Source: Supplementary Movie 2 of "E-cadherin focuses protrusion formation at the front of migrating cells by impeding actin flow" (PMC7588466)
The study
The authors film primordial germ cells (PGCs) migrating singly inside live zebrafish embryos. These cells move using rounded membrane protrusions called blebs. The authors test what the cell-cell adhesion protein E-cadherin does in this migration.

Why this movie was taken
It maps flow inside one polarised, migrating PGC; no E-cadherin treatment is stated for it. Both panels show the same cell at the same time: left, cytoplasm (cytoplasmic EGFP); right, actin (LifeAct-mCherry). Raw fluorescence is not shown. Small arrows are flow directions computed by BioFlow software, separately for each channel. Arrow colour gives speed: blue is 0, red is 44.4 µm/min (cytoplasm) or 46.8 µm/min (actin). The grey shape with black outline is the cell body, detected from the cytoplasmic signal in both panels. The large black arrow gives the migration direction (up). Asterisks appear in some frames; the available text does not explain them. Printed clock 0.0 to 24.0 s; scale bar 5 µm.

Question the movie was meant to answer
How do cytoplasm and actin each move inside a migrating PGC, including where its outline changes?

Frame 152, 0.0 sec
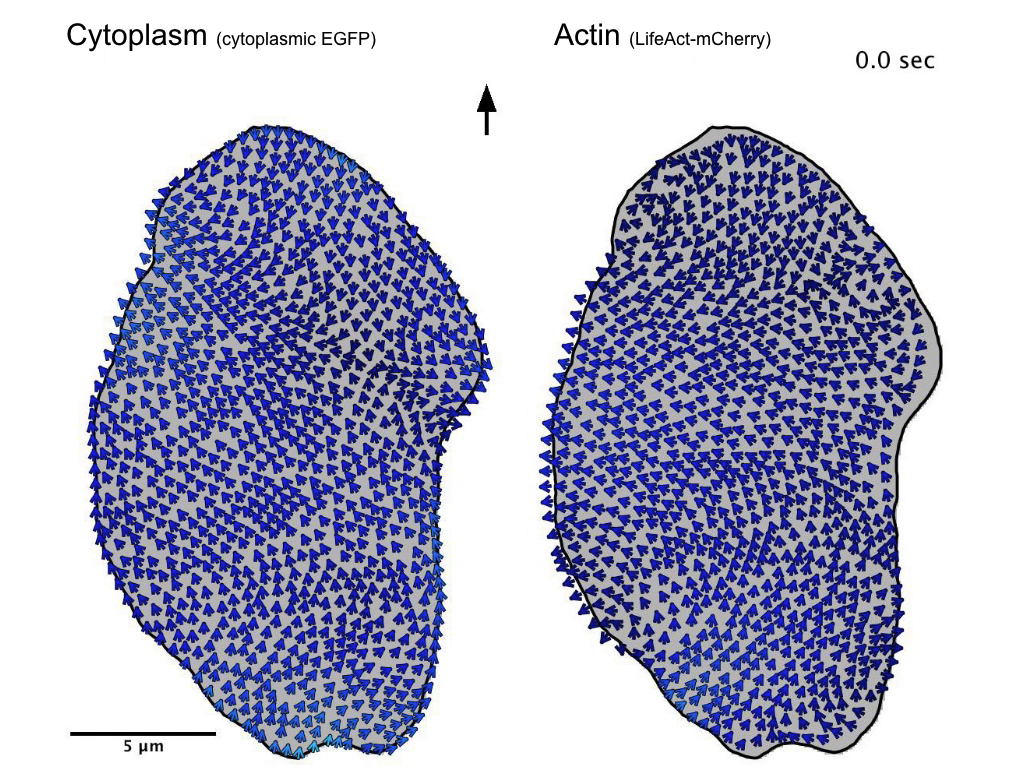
A zebrafish primordial germ cell moves by blebbing. From other work, actomyosin contraction pressurises the cytoplasm, the membrane comes away from the actin cortex or unfolds at the front, and cytoplasm fills the bulge before a new cortex assembles beneath it. Cortical actin in these cells is also known to flow rearward, and E-cadherin could couple that flow to neighbouring cells for traction. Mapping the fluid cytoplasm and the actin network separately tests whether they travel together or part ways where the outline changes.

At this moment the cell is elongated along its migration axis but is not driving a strong stream into its front. Cytoplasm in the rear moves forward while cytoplasm at the leading tip moves slowly back, and the two streams turn sideways, mostly toward the left flank and partly into a bulge on the right. Actin also moves forward from the rear and veers left across the middle, but it is slow and disordered near the front and does not share the clear outward flow into the right bulge. Speeds are near the bottom of both scales, with the quickest cytoplasm along the flanks and rear edge. The cell is probably between major protrusions, though one frame cannot show whether the bulge is growing.

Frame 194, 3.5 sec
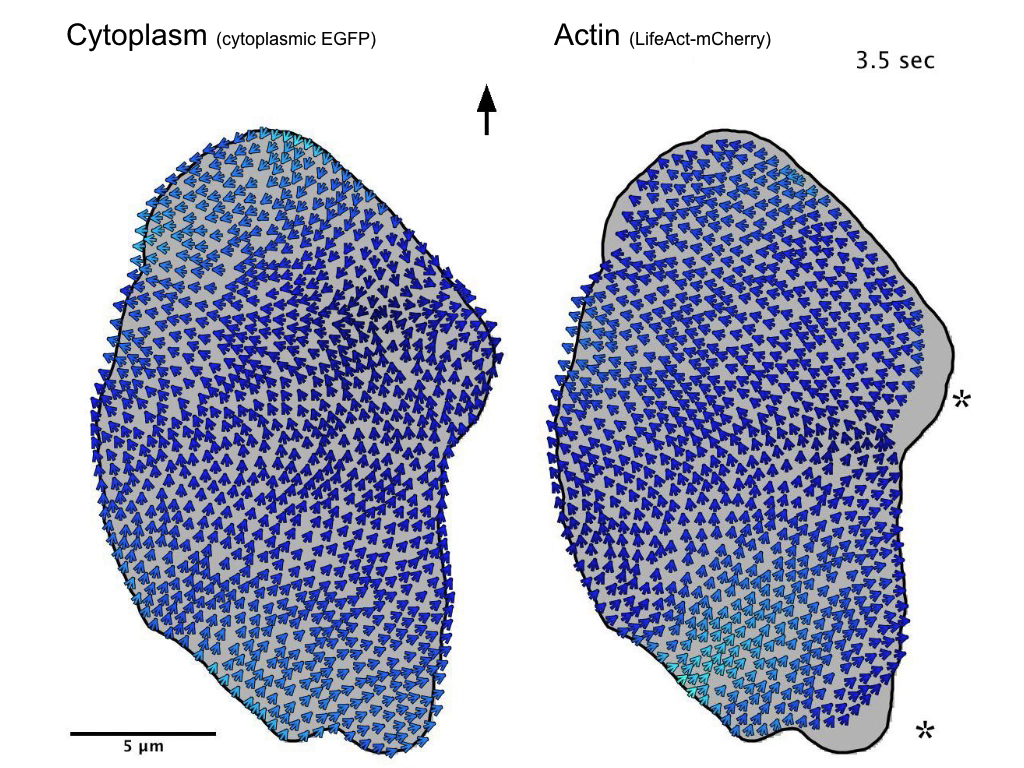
The cell inflates its right-flank bulge as a bleb, which settles the earlier uncertainty over whether it was growing. At about 1 s, cytoplasm and actin both surge forward from the rear, reaching over half the scale maximum there. Rear cytoplasm then slows while actin stays fast to 1.5 s, and at 2 s a burst of cytoplasm enters the bulge, heading outward and rearward at about half maximum. This order fits a rear contraction raising pressure that is released at a weak site in the cortex, though some of the shared surge could be whole-cell displacement.

The bulge's margin gains only a few tenths of a micrometre, mostly on its rearward side where the burst was heading, yet the zone inside it without actin vectors roughly triples in area. By 3.5 s, actin nearby moves away toward the left flank while cytoplasm in the bulge is almost still, so actin withdrawal as well as outward growth widens that zone. Fluid now fills space the trackable actin network has not entered or has left. A rear corner also lacks actin vectors; the asterisks beside both probably mark bleb-like regions. The leading tip has not advanced.

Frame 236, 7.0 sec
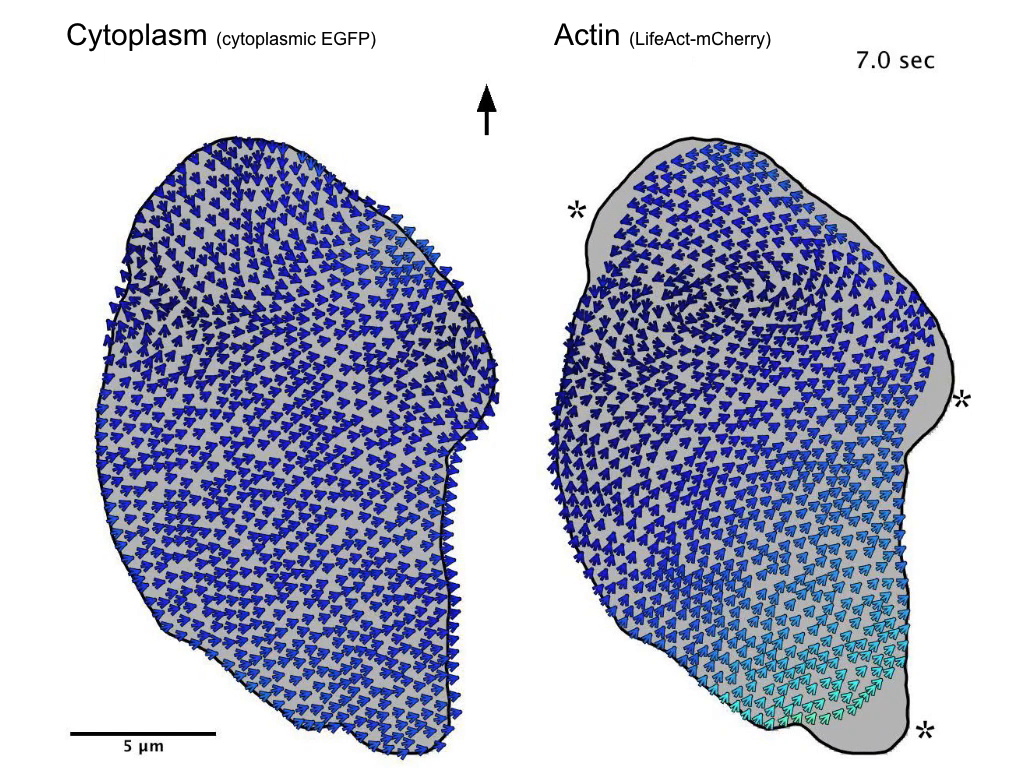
The cell opens another bleb-like region at its left front shoulder, so its front spreads sideways instead of advancing. From about 4 s, actin sweeps from the right side of the front toward that shoulder at over half the scale maximum, with slower cytoplasm moving the same way. The shoulder pushes out by roughly half a micrometre, yet tracked actin stops short of it, and an asterisk now marks it. Actin flow there dips at 5 s, recovers by 6 s and fades by 7 s; meanwhile the tip slips slightly back. Fluid has probably again filled space ahead of the actin network.

At 4.5 s rear actin runs the opposite way, toward the right flank, while rear cytoplasm stays slow. Rigid turning of the cell should carry both together, so at least part of this is probably actin-specific. By 7 s, actin pulls forward from the rear corner, enlarging its actin-poor zone. The right bleb has stopped growing, and actin edges slightly back into it, possibly as cortex rebuilds.

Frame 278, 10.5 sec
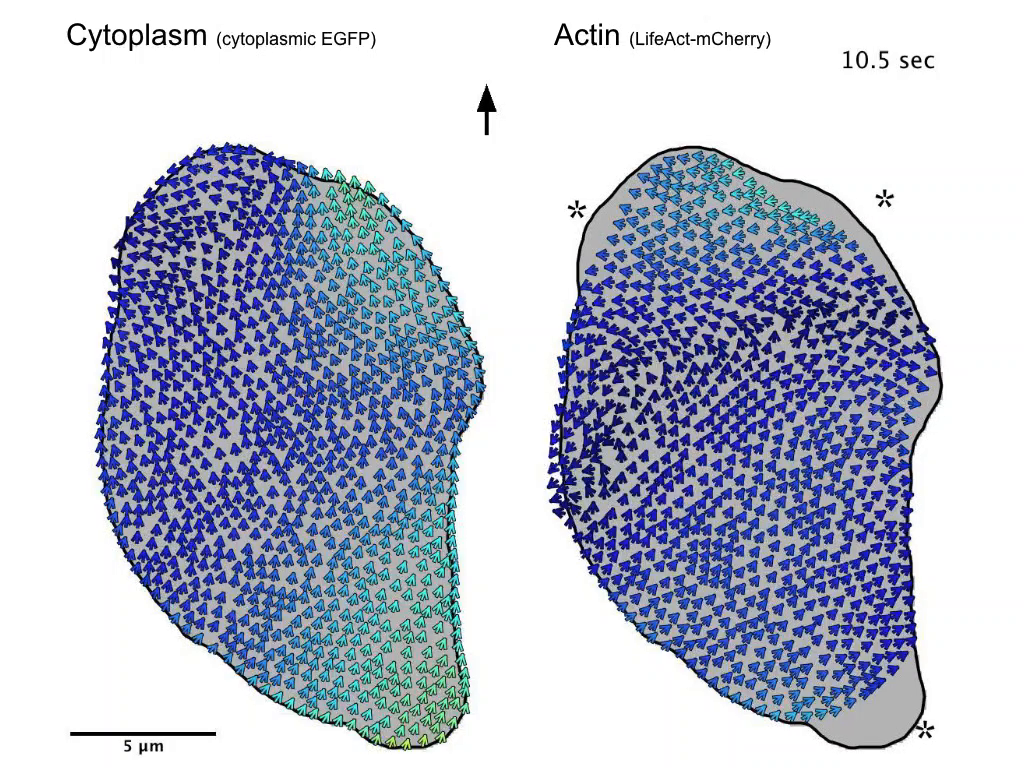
The cell now opens a bleb-like region on the right side of its front as the older right-flank bleb is repopulated with actin. From 8 s, front actin runs leftward at well over half the scale maximum, then turns rearward along the left flank. A gap without actin vectors opens at the right front by about 8 s, before that margin bulges near 10 s, so the cortical network probably thinned or pulled away first, leaving a weak site. The margin itself gains only about 0.2 µm; the bulge stands out because the margin between it and the old tip sinks by about 0.4 µm.

At 7.5 s cytoplasm pulses rearward into the actin-poor rear corner, which widens sideways by about 0.4 µm by 10 s. At 10.5 s the stream reverses, running forward from that corner along the right side into the new bulge at about half maximum. Rear actin moves the same way at only about half that speed, so whole-cell displacement alone cannot explain the stream; pressure-driven flow fits better.

In the older bleb, actin vectors now reach the margin, which has drawn slightly inward, and its asterisk is gone. This strengthens the case for cortex rebuilding. The tip slips back about 0.2 µm as the rear edge moves forward about 0.1 µm, so the cell is shortening, which fits contraction, and blebbing has not yet produced net advance.

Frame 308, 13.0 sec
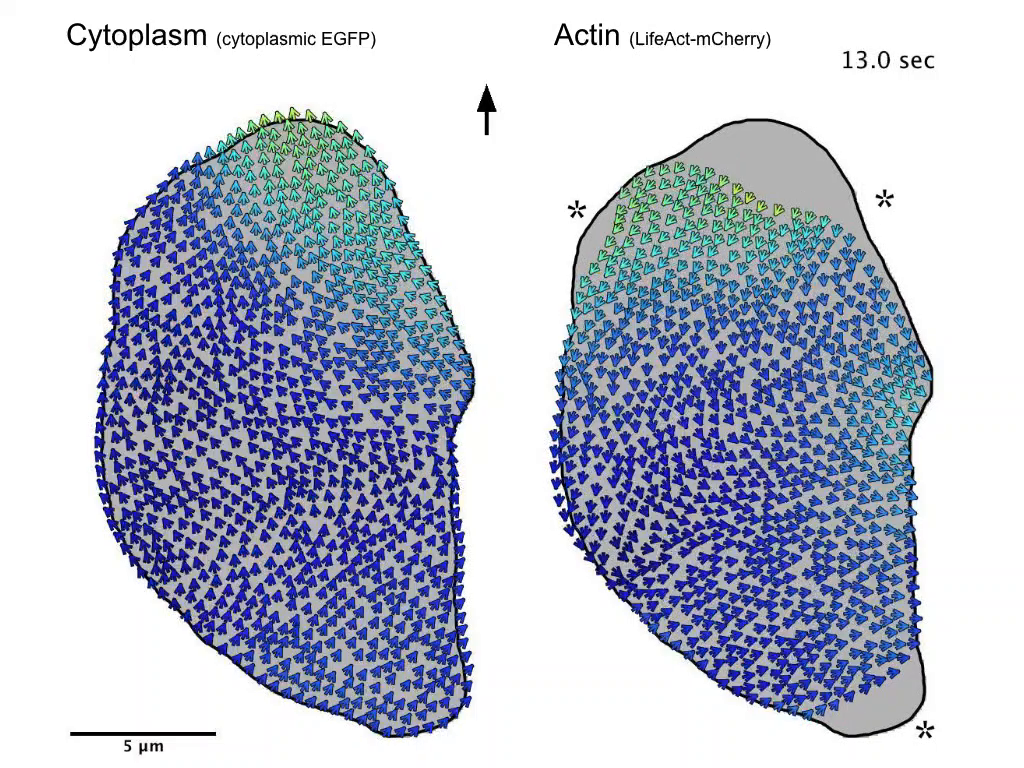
The cell now makes its first net advance: the right-front bleb grows into a new leading tip, ending the tip's backward slip. After a lull in the rear at 11 s, cytoplasm streams into the bleb near the scale maximum by 11.5 s, fed mainly from the right front half, and stays near that speed to 12.5 s. The margin barely moves at first, then jumps about 0.8 µm between 12 and 12.5 s. By 13 s it has extended about 1.1 µm locally and stands 0.8 µm beyond the old tip. Actin quickens at 12 s and peaks at 12.5 s, sweeping left and rearward from the bleb's base.

Cytoplasm going forward while actin goes back cannot be whole-cell displacement; it fits pressure-driven inflation with retrograde cortical flow. Because inflow is already near maximum a second before actin peaks, the fast actin flow probably did not start it. The margin's jump does coincide with the actin peak, so abrupt cortical release, or unfolding of stored membrane known at these cells' fronts (PMC8260996), may have let the bleb spring out. The rear edge moves forward about 0.3 µm over this interval; in other films of these cells the back also retracts as a bleb fills, without a change in cell volume (PMC6391022).

By 13 s both flows have dropped to roughly half maximum, and rearward actin flow extends down both flanks. No actin vectors have re-entered the bleb, so a new cortex is not yet evident.

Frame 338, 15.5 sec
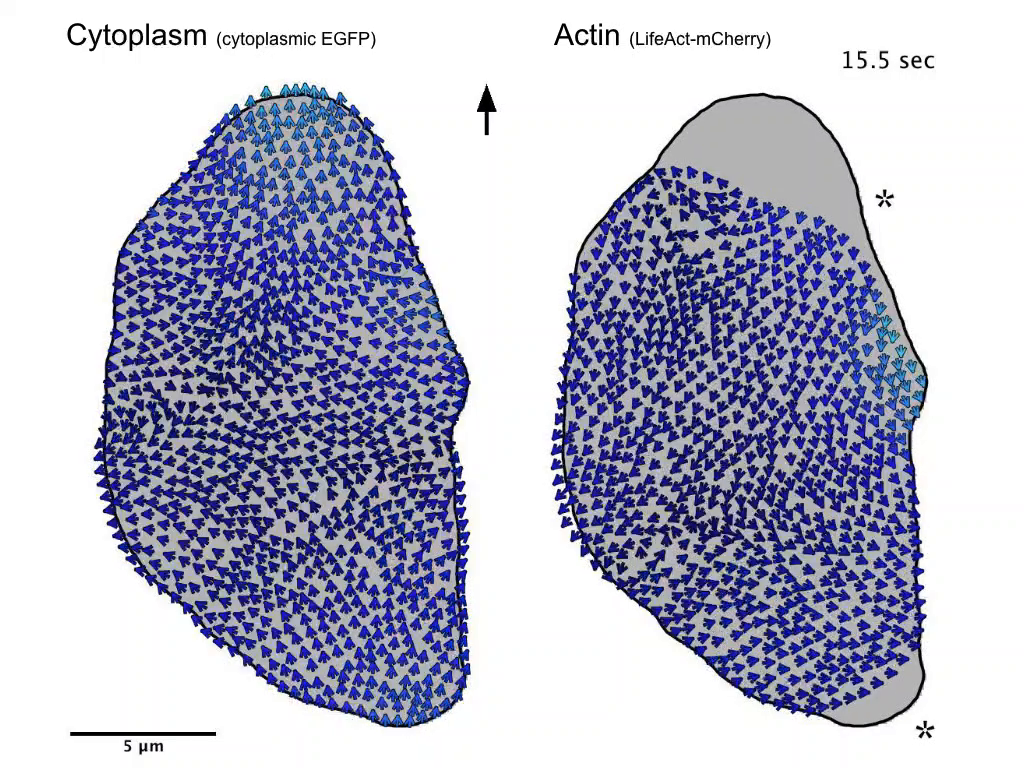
The cell keeps inflating its leading bleb, now mainly by adding volume ahead of an actin boundary that has nearly stopped retreating. Cytoplasm enters in pulses: forward flow spans the whole cell at 13.5 s, eases in the rear by 14 s, then strengthens again at 15 s, exceeding half maximum along the bleb's right side. The tip gains about 0.6 µm. Rear actin stays slow during the first pulse, so that pulse is not simply whole-cell displacement; intermittent contraction may be driving it, though contractility is not measured here.

Front actin still runs left and rearward quickly at 13.5 s, then slows sharply by 14 s. Bleb growth therefore continues without sustained fast retrograde flow. Actin vectors fill the left shoulder as its asterisk disappears, probably marking cortex recovery there, and this may help confine expansion to the front.

By 15.5 s inflow has weakened, with the bleb still free of actin vectors. The rear edge has moved forward slightly, about 0.2 µm, so the cell is mostly elongating.

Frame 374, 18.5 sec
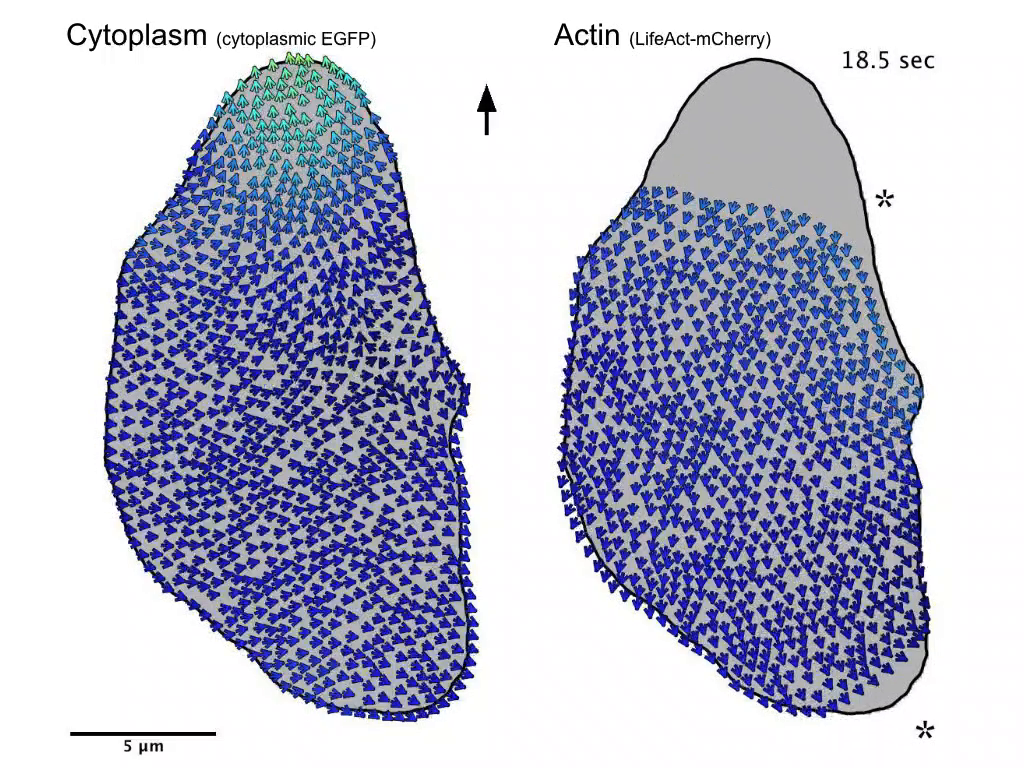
The cell is now driving sustained inflow into the leading bleb, which lengthens by about 0.8 µm at the tip while the rear gains only about 0.2 µm. Inflow swells at 16.5 s, ebbs at 17 s, then runs at about half maximum or slightly above near the tip from 17.5 to 18.5 s. At 17.5 s cytoplasm moves inward from the left rear flank, and by 18 s it also streams from the left shoulder, which draws back slightly. That sequence fits fluid squeezed out of the body, though contraction itself is not shown.

Actin does not rise with this surge: it is slow at 17.5–18 s except along the right flank, then moves rearward almost throughout the cell at 18.5 s. Inflation therefore does not need matching fast retrograde flow. The actin boundary retreats again, mostly on its left side by about 0.5 µm, which also enlarges the bleb's actin-poor zone. With no actin vectors re-entering the bleb, cortex rebuilding still lags behind expansion.

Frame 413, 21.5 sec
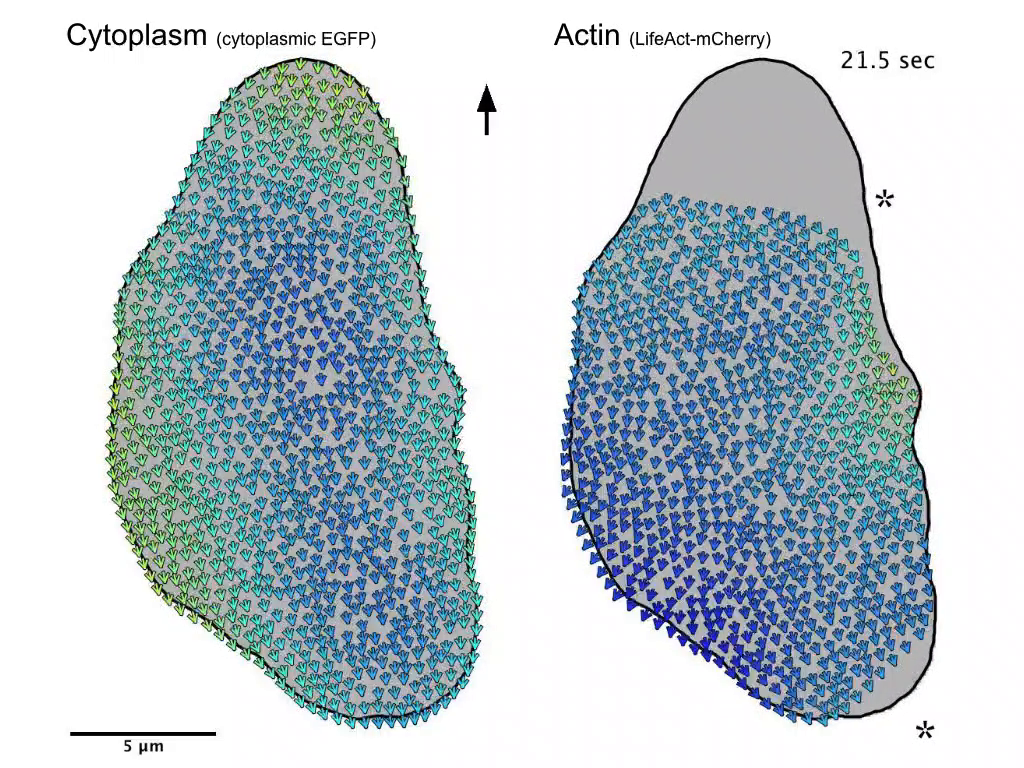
The leading bleb slows and then stops lengthening: inflow fades by 19 s, the tip gains only about 0.2 µm up to 20 s, and it slips back as far by 21.5 s while the bleb's right side widens slightly. Inflation has probably relaxed the pressure difference feeding the bleb, or membrane tension now resists it.

Actin keeps moving without that inflow. At 19 s, right-flank actin runs rearward at over half the scale maximum beside slow cytoplasm, so this flow is actin-specific. By 19.5 s cytoplasm has reversed and drifts rearward through the whole cell, including the bleb, alongside actin. This shared rearward movement strengthens at 20.5 s and again at 21.5 s, when cytoplasm is fastest at the tip and left flank; between them, at 21 s, rear actin sweeps toward the right flank at over half maximum. Because the tip and rear edge both shift back by about 0.2 µm, the shared movement is probably largely a backward slip of the cell, though the slower cell centre and actin's separate sweep rule out pure rigid motion.

The actin boundary retreats only about 0.2 µm, and the bleb and rear corner still lack actin vectors. Stalling therefore precedes any detectable cortex rebuilding.

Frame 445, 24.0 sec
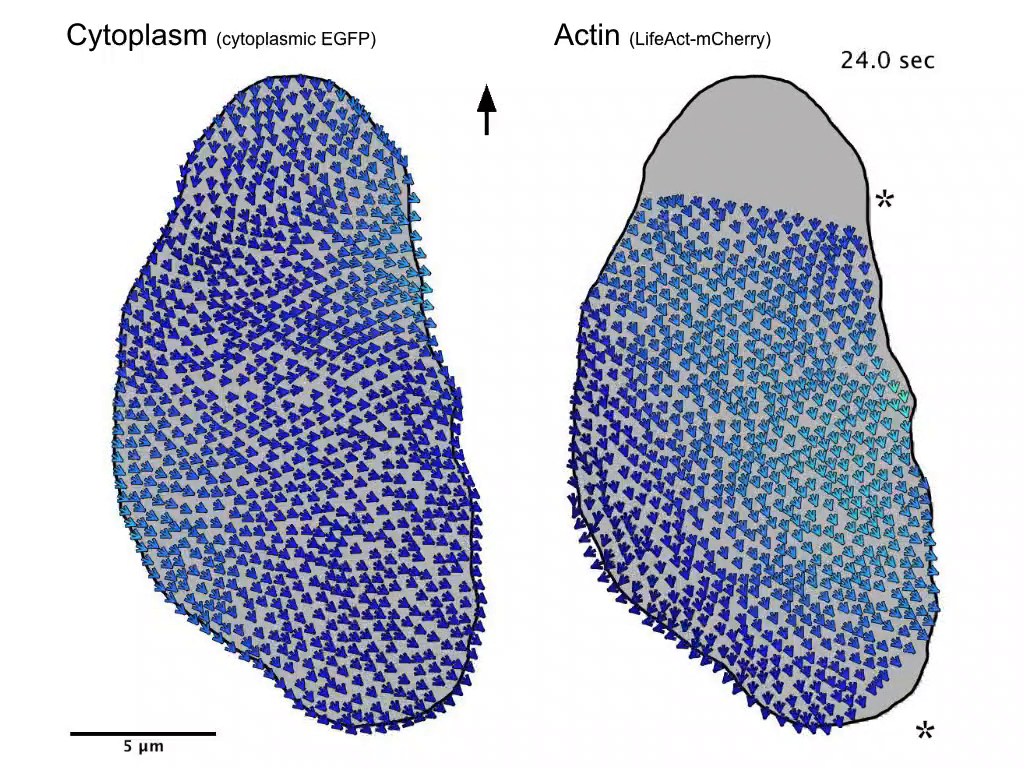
The cell lets its leading bleb recoil: the tip draws back about 0.4 µm and becomes blunter, while the actin boundary at the bleb's base stays almost still, so the bleb itself shortens. The rear edge shifts back only about 0.2 µm, so a whole-cell slip explains only part of this. At 23.5 s, cytoplasm flows rearward in the bleb while the body's cytoplasm and actin are nearly still, pointing to local backflow. Membrane tension is probably rounding the bleb as driving pressure falls.

Actin does not simply follow: front actin moves rearward briskly at 22 s, stalls by 23.5 s, then resumes along the right flank at 24 s as cytoplasm drifts slowly rightward. At the bleb's right base, actin vectors reach about 0.4 µm closer to a margin that hardly moves, possibly an early refilling from the side. The rest of the bleb remains free of actin vectors. Shortening therefore begins without detectable cortex beneath the tip, although a thin cortex could escape tracking: in another germ cell of this study, LifeAct lines a new bleb within about 6 s while the old actin wall persists at its base. Most of the bleb's advance survives at the end.

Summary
A primordial germ cell advances by pushing cytoplasm into blebs, places where membrane bulges ahead of the actin network. Contraction is known to pressurise such cells; here it is only inferred. From 0 to 12 s the cell makes no net advance: the tip slips back and the rear moves forward, so the cell shortens by about 1 µm, as contraction would produce. Bleb-like regions open at the right flank (by 3.5 s), left front shoulder (from 4 s) and right front (8–10 s), and tracked actin later refills the first two. At 11.5 s cytoplasm surges into the right-front site; its margin springs out at 12–12.5 s, and by 13 s this bleb is the new tip, while actin flows rearward from its base. Pulsed inflow lengthens it until about 18.5 s. Inflow then fades, both flows turn rearward by 19.5 s, and the tip draws back about 0.6 µm between 20 and 24 s. From start to end the tip gains about 1.2 µm and the rear about 0.6 µm.

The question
The movie answers this partly: clearly for flow direction, in one cell, but not for cause. Cytoplasm and actin often move together, but part ways where the outline expands. At 13.0 s cytoplasm streams forward into the leading bleb while front actin moves rearward and leaves the bleb free of vectors; 18.5 s shows the same opposition with slower actin. At 7.0 s smaller bulges likewise lack actin vectors. At 24.0 s rearward actin flow continues without forward inflow, so the two are not locked together. The forward stream with rear-edge advance agrees with earlier work showing that germ-cell blebs fill by redistributing cytoplasm at constant volume (PMC6391022). Missing vectors may hide a thin cortex, whole-cell displacement contributes to both maps, and E-cadherin's role is not tested.

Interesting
1. Three bleb sites open in turn around the front and flank, but only the right-front one becomes the leading edge. Sites may compete for pressure, with cortex recovery silencing the losers. Confidence is moderate for the sequence, low for competition. Test: locally ablate the cortex at one site and measure growth at the others.

2. The rear corner lacks actin vectors from about 1 s through 24.0 s. Its empty zone grows until about 9 s as actin pulls away and the corner widens, then shrinks by about three quarters as the rear moves forward. It could be a rear bleb or a retraction remnant whose cortex detached, or a dim, out-of-focus region; another germ cell in this study also has weak LifeAct at its rear tip. Confidence is high that it persists, low on its cause. Test: image membrane, actin and myosin in three dimensions.

3. The leading bleb stalls and recoils before actin vectors re-enter its tip, more than 11 s after it opened; only its right base is partly refilled by 23.5 s. In another germ cell of this study, raw LifeAct lines a bleb within about 6 s while the old actin wall stays at its base, so tracking here may follow the old wall and miss a thin new cortex. Otherwise membrane tension or falling pressure may limit growth first. Confidence is moderate for the order of the tracked signals, low for the mechanism. Test: combine a membrane-tension probe with sensitive actin and ezrin imaging, then inhibit myosin mid-growth.

